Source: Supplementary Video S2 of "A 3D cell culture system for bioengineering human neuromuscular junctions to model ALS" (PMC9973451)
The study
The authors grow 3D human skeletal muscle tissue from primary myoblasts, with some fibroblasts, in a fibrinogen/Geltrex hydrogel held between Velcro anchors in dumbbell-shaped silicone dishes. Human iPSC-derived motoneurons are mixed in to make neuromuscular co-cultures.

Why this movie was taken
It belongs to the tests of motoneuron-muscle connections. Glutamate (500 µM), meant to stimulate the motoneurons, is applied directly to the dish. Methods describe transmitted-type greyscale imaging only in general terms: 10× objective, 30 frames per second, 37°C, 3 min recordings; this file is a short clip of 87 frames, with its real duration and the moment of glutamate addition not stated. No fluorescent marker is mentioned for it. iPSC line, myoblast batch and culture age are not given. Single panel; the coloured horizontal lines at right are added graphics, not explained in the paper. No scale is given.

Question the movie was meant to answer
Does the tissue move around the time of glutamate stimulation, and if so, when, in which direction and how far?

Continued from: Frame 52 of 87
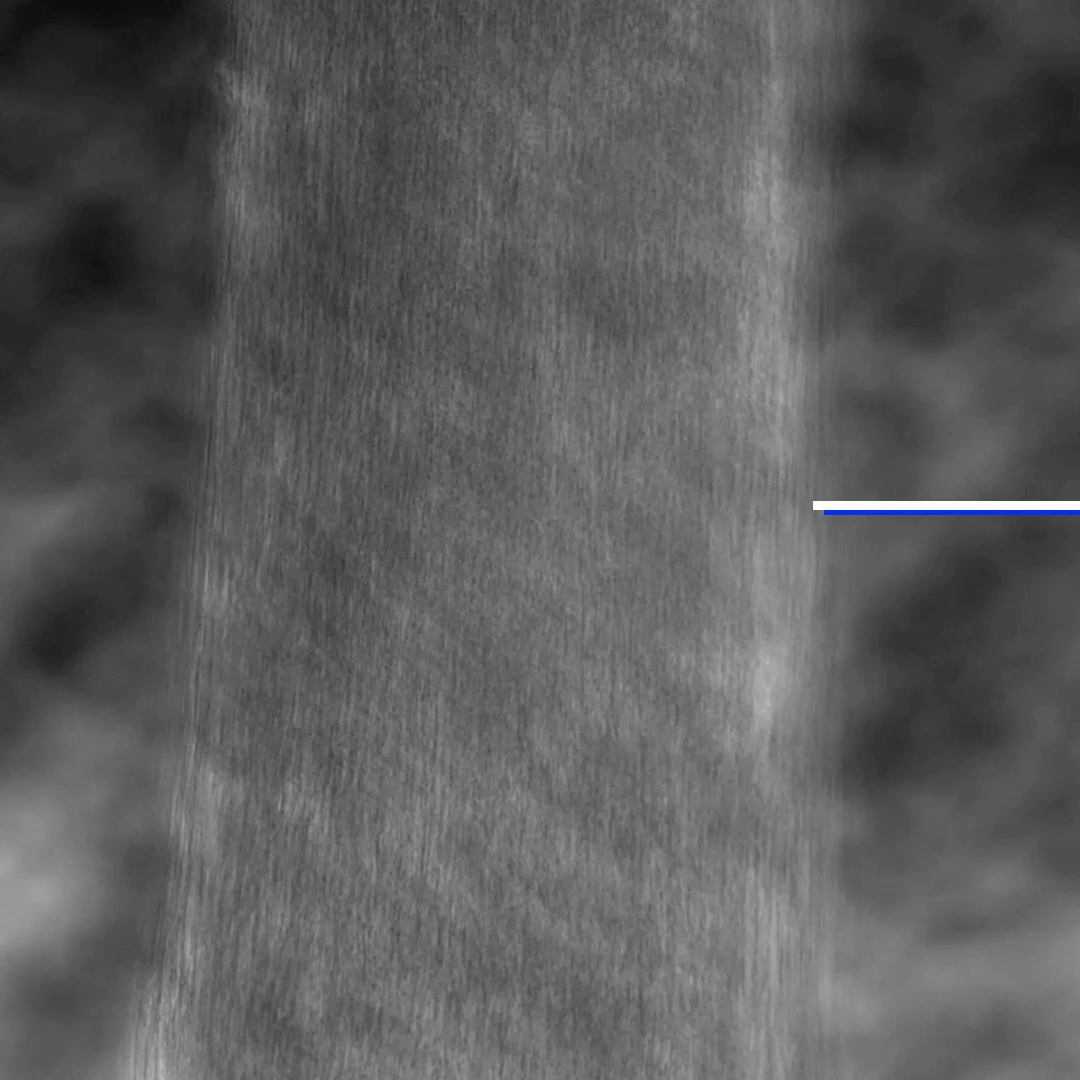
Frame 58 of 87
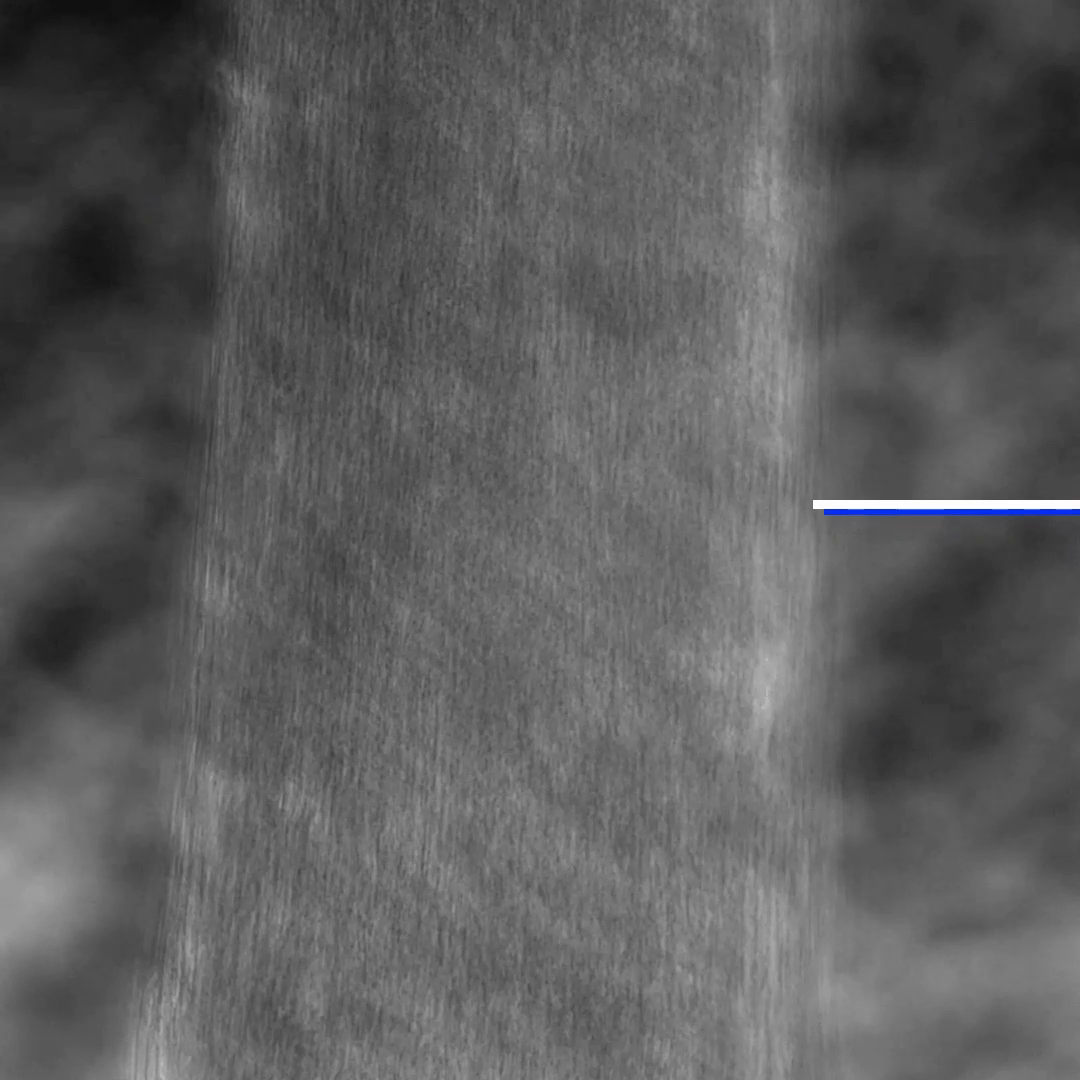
The muscle strip keeps sliding away from its wider part, by about another 0.2% of the strip's width over these six steps, and keeps narrowing with both margins moving inward. The total shift along the axis is now a little over 1% of the strip's width and the total loss of width about 2.2%. The pace seems to pause and then catch up within the last three frames, but a horizontal break in the image falls there too, so this hesitation is most likely encoding rather than a twitch.

The movement is far too fast for the remodelling of a gel by fibroblasts, which usually takes hours, if playback is close to real time. Muscle fibres activated out of step, or an elastic gel yielding to tension set up elsewhere, fit the steady course better. Neither points specifically to motoneurons driven by glutamate, since spontaneous muscle activity would pull in the same way.

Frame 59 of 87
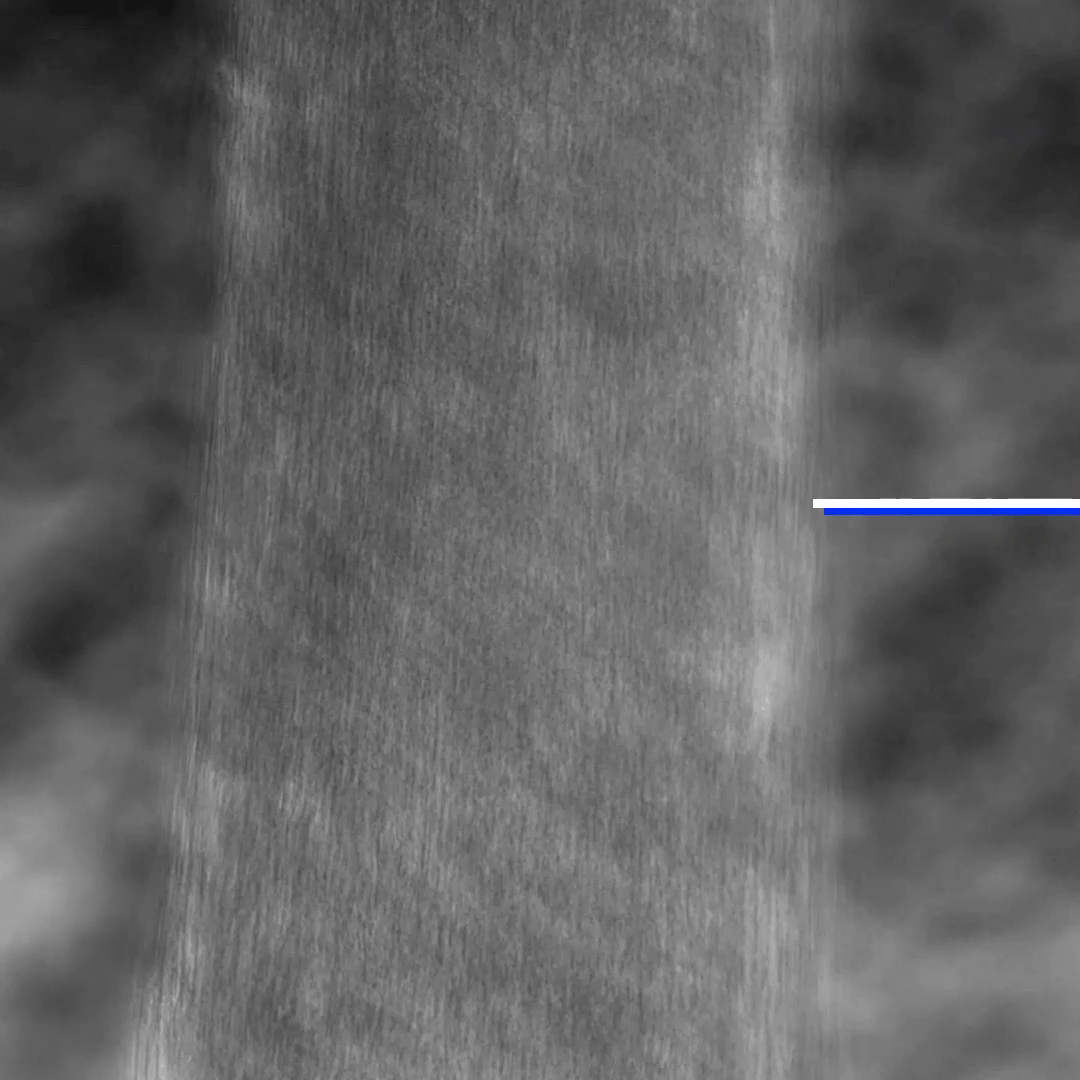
The muscle strip advances a little further along its axis in this single step, away from the wider part, by about 0.04% of its width, and the added line moves with it. That is the same pace as in the frames just before, so the step continues a slow pull and is not the onset of a twitch. The slight brightening affects tissue and surroundings together and does not come from the fibres.

A small movement need not mean a small force. Fibres held between stiff anchors contract almost isometrically, with myosin raising tension while the strip hardly shortens, so much of any force would not appear as displacement. At about 1.9 s at the stated rate the tissue is still moving, but its tension, and whether motoneurons set it, cannot be read from position alone.

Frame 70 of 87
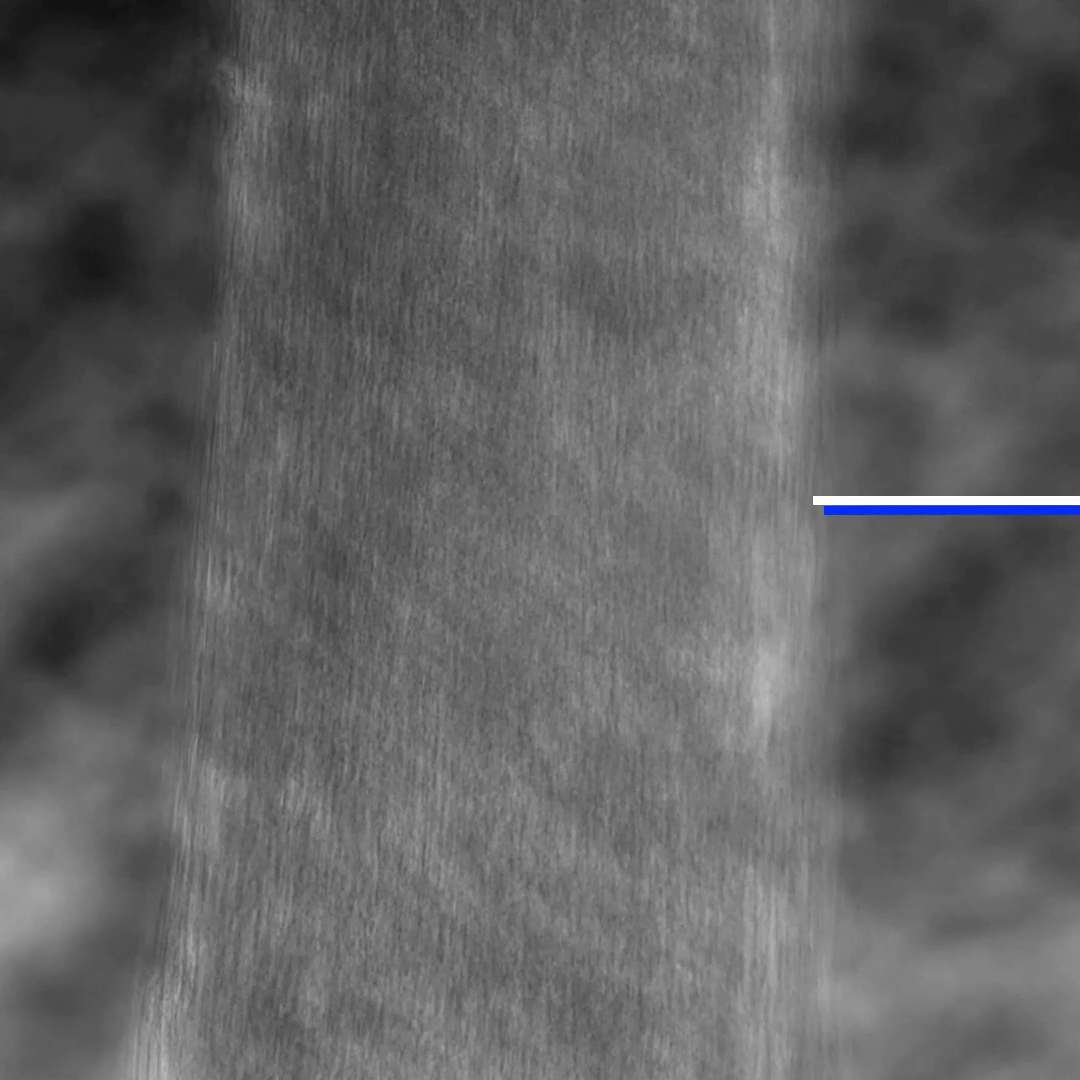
The muscle strip continues to slide away from its wider part, by about 0.4% of its width over these eleven steps, nearly as fast as before. Narrowing goes on but more slowly, and now comes mostly from the margin opposite the added line, because the nearer margin has almost stopped. The strip is about 2.6% narrower than at the start and has shifted about 1.6% of its width along the axis.

No step reverses over about 0.37 s at the stated rate, whereas a single twitch would normally rise and relax within a few tenths of a second as the sarcoplasmic reticulum takes calcium back up. Sustained activation of fibres out of step, fused contraction or passive gel creep all remain possible. If the clip was sped up from a longer recording, brief twitches could fall between frames and the pull would be slower than it looks. Glutamate's role remains undetermined.

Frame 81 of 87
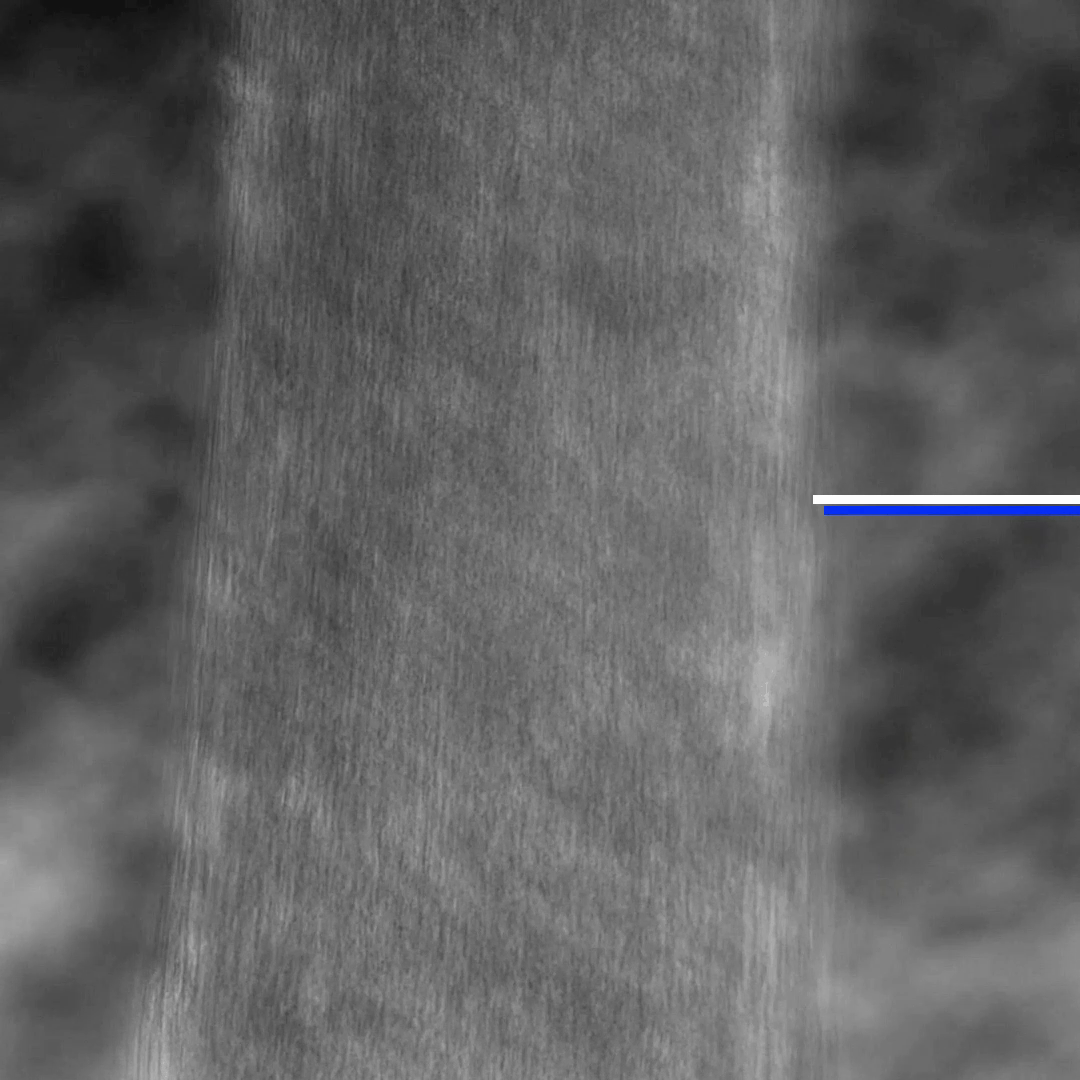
The muscle strip is still moving away from its wider part, by another 0.3% of its width, and still narrowing, but more slowly than before: the axial pace falls by roughly a sixth and the narrowing by almost a third. The pull is weakening or meeting more resistance, as expected if steady myosin force is being balanced by the stretched gel and anchors, or if a passive creep is running down.

The added line moves one last small step and then stops while the tissue carries on, so it no longer reports the muscle's position. A brief horizontal break across the image in frame 74 distorts tissue and background alike and clears without displacing anything, so it is an encoding fault.

No recoil appears. Most fibres falling silent together would probably let the elastic strip spring back, so whatever holds it forward persists. Nothing yet identifies glutamate-driven motoneurons as the cause.

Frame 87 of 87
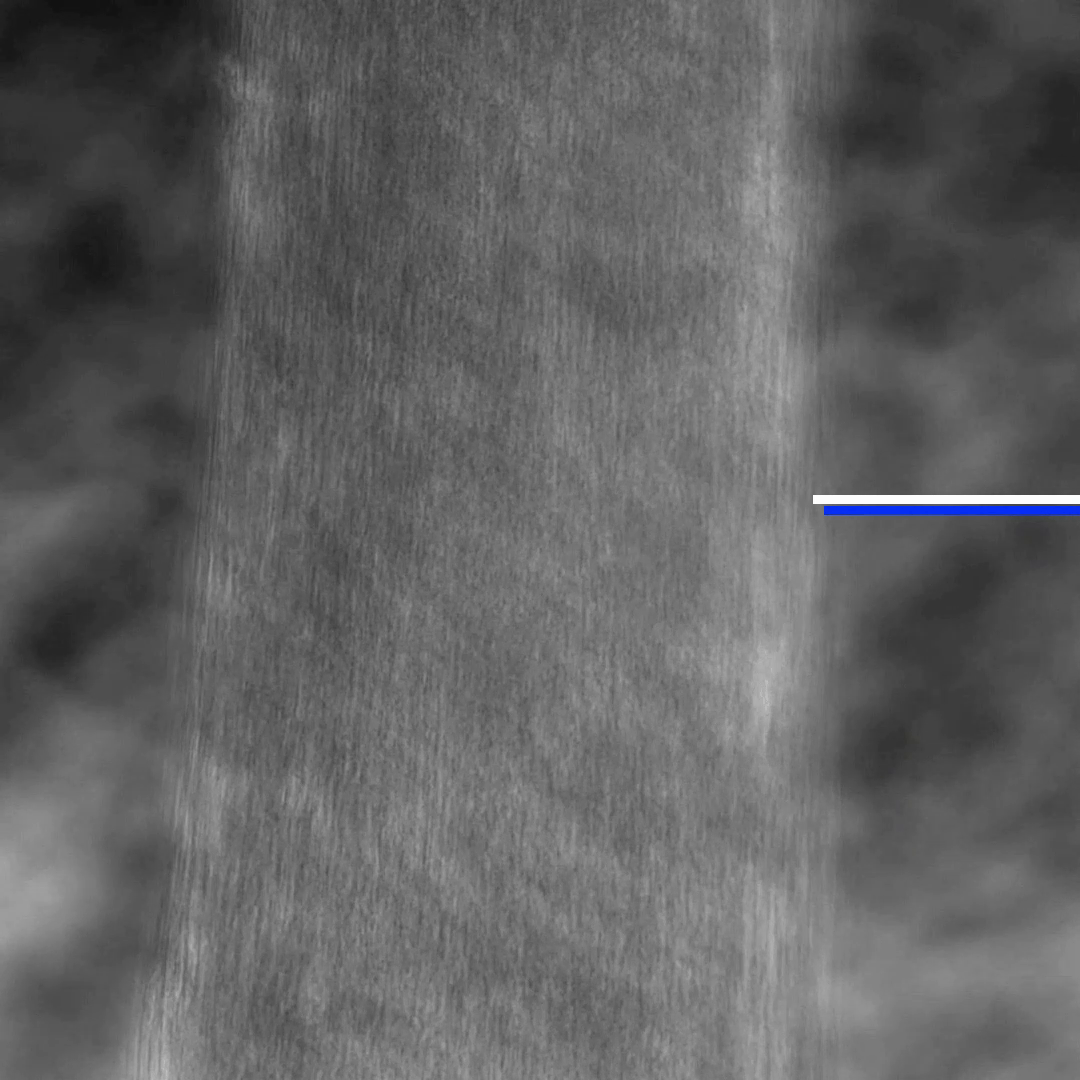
The muscle strip ends the clip still creeping away from its wider part and still narrowing, at a lower pace than at mid-clip. It advances by about 0.14% of its width in these six steps, roughly 0.2 s at the stated rate, while the added line stays fixed. The pull has slowed but has not levelled off, and there is no twitch or recoil. If fibres are holding tension, myosin is probably still cycling against the gel and anchors; slow gel creep would look the same.

Over the whole clip the tissue has shifted along the fibre axis by about 2% of its width and become nearly 3% narrower, with the margin beside the added line moving in first. The surroundings drifted much less. Even so, the movement does not show that motoneurons drove it, because glutamate's arrival is not visible. In similar human 3D co-cultures, blocking transmitter release or nicotinic receptors abolished contraction to glutamate (PMC6516829), and loss of this movement under such block would be the stronger test of working synapses.

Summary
Muscle fibres lie lengthwise in this strip, so their myosin-driven forces should add up toward the anchors. Glutamate should reach them indirectly: motoneurons fire and release acetylcholine, which triggers calcium release and contraction. The movie shows none of these upstream steps.

The tissue moves slightly, slowly and in one direction. Through about frame 12 (0.4 s at 30 frames per second) any movement is too small to separate from image noise. Over frames 13–31 the margin beside the added line moves inward, while the opposite margin drifts very slightly outward. From about frame 31 the whole stretch also slides along the fibre axis, away from the wider part, and the opposite margin turns inward. Both movements slow toward the end but have not stopped at frame 87 (2.9 s). Landmarks across the whole strip take part and the blurred surroundings shift far less, so whole-image drift is not the explanation. There is no twitch, ripple or recoil. A sustained pull from beyond the narrower end is a likely reading; passive gel creep or an out-of-plane movement remains possible.

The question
The movie answers this partly. The tissue moves about 2% of the strip's width along its axis, away from the wider part (about 1.7% relative to the surroundings), and becomes nearly 3% narrower. The margin beside the line moves inward by about 1.6% of the width and the opposite one by about 0.7%. Narrowing becomes detectable around frames 12–16; most of the axial shift comes after frame 31. Frame 1 against frame 87 shows this best. The added line follows both movements in outline but stops at frame 74, before the tissue does, so it slightly understates the axial shift. Without a scale no absolute distance is possible, and real timing is uncertain because playback speed is unknown.

Whether movement follows glutamate is not answered. The whole field dims between frames 6 and 8, tissue and surroundings alike, and stays dimmer; the movement becomes detectable soon after. That could be handling of the dish or addition of liquid, but it could equally be a lighting change. There is no unstimulated or receptor-blocked comparison. In similar human 3D co-cultures, glutamate caused contractions that botulinum toxin or tubocurarine abolished, and muscle alone did not respond to it, at a tenfold lower dose of 50 µM (PMC6516829).

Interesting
The strip narrows evenly from margin to margin while its length in view grows by only about 0.2%. Shortening muscle should widen, because its volume is nearly constant (PMC4195266), and so small a stretch could account for only about 0.1% of narrowing. Most of the lost width has probably gone into depth, as a flat strip becoming rounder, or reflects tilting about the long axis. Confidence: moderate that it narrows, low for why. Test: map strain along the whole tissue, with side-view imaging.

The pull is smooth and one-way. The paper's Video 1, whose stimulus and playback speed are not known here, shows a faster and larger pull that then returns, so these tissues can recoil. The steady course here could reflect many fibres firing out of step, fused contraction or gel creep. Confidence: high for the pattern, low for the cause. Test: record calcium and force at known frame rate, with vehicle, tubocurarine, tetrodotoxin and glutamate-receptor blockers. Muscle-only tissue would test direct effects, since rodent muscle endplates do carry NMDA-type glutamate receptors (PMC6770210).

Inward movement of one margin comes before most of the axial shift and before the other margin moves in. Fibres near that margin may be recruited first, perhaps because glutamate or innervation reaches them sooner, or the strip may simply shift sideways before it slides. Confidence: moderate for the order, low for the reason. Test: track both margins during calcium imaging, then stain for motoneuron terminals and acetylcholine receptors.

